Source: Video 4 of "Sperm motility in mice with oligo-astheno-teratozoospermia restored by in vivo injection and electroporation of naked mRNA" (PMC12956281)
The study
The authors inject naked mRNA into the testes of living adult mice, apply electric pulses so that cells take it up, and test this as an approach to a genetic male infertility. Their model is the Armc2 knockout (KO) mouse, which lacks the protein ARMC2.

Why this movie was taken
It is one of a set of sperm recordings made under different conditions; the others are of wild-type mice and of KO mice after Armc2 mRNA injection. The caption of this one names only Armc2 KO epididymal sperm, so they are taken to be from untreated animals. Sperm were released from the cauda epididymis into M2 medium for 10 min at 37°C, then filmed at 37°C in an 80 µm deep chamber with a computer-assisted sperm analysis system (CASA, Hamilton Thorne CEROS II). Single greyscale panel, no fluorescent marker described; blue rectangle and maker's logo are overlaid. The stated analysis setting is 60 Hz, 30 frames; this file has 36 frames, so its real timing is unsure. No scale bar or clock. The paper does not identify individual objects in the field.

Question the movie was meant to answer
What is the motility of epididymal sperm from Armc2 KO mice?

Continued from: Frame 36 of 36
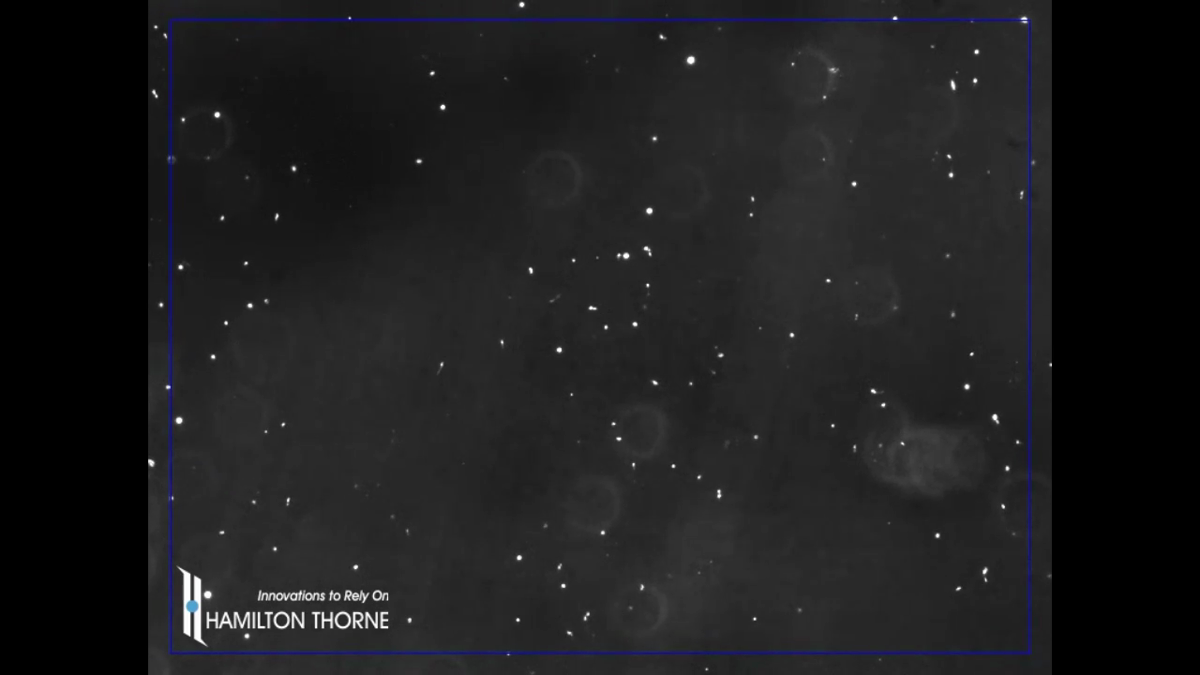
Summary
A mouse sperm swims when dyneins slide the axoneme's microtubule doublets and the radial spokes and central pair coordinate that sliding into a travelling bend. From other work, ARMC2 carries radial spokes into growing algal flagella (PMC8789290); in Armc2-deficient mice, sperm flagella are absent, curved or short and lack the central pair (PMC13246696).

Here, Armc2 KO sperm from the cauda epididymis were immotile throughout. In the first field (frames 1-18, about 280 ms if 60 Hz applies) no head-like body advanced, turned or rocked. The recording then jumped to a second field at frame 19, a change of view, not movement. This second population was equally still through frame 36, again about 280 ms. A few cells in both fields carried a short stub that never bent.

The wild-type recording shows what was missing: more than half of its sperm-sized bodies left their place within 15 frame steps, their heads swung widely, and many trailed a long tail. Stillness across two KO fields suggests a cause shared by the preparation, most likely axonemes too short or too disordered to form a propagating bend. General cell death or poor handling of this sample could look the same.

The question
KO epididymal sperm show no visible motility, neither progression nor beating in place. Comparing frames 1 and 11 shows this for the first field, and frames 19, 29 and 36 for the second. The contrast with wild type does not need the absolute frame rate, if both files were saved alike: over the same 18-frame window wild-type swimmers typically moved about two of their own visible body lengths.

The movie answers clearly that progressive swimming is absent among the cells seen, but only partly answers the wider question. Slow beats (below about 4 Hz at 60 Hz), faint twitching or a motile fraction of a few percent could be missed. The frame rate is unsure: each field lasts only 18 frames, so if these were resampled from 30-frame acquisitions each window would be nearer half a second. It does not show why the sperm are still: internal flagellar structure is not seen, viability is untested, and the untreated status is assumed.

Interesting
1. Many bodies are compact and round, with few elongated ones (frames 1, 19): about a third of the sperm-sized bodies are clearly elongated, against about three quarters in the wild-type recording. They could be heads with no tail, shed round germ cells, cytoplasmic droplets or debris, so the true sperm count may be lower than it looks. Confidence is moderate for the difference, low for identity. DNA and acrosome staining, compared with wild type, would test this.

2. A few bodies in both fields carry a short extension, straight or gently curved, and no resolved long tail (frames 1-18 and 19-36), although wild-type tails are resolved on this system. This could be a stubby flagellum, or a head and midpiece whose thin tail is too dim. Confidence is low to moderate. High-magnification phase contrast, acetylated tubulin staining and electron microscopy would tell.

3. A large, diffuse, out-of-focus mass in the second field stays in place beside small bright bodies (frames 19-36). It could be epididymal tissue, a secretion clot or clumped immotile cells; debris outside the chamber is also possible. Bright out-of-focus bodies also occur in the wild-type recording, so it is probably not a KO trait. Confidence is very low. Focusing through the depth, then DNA and epithelial marker staining, would identify it.

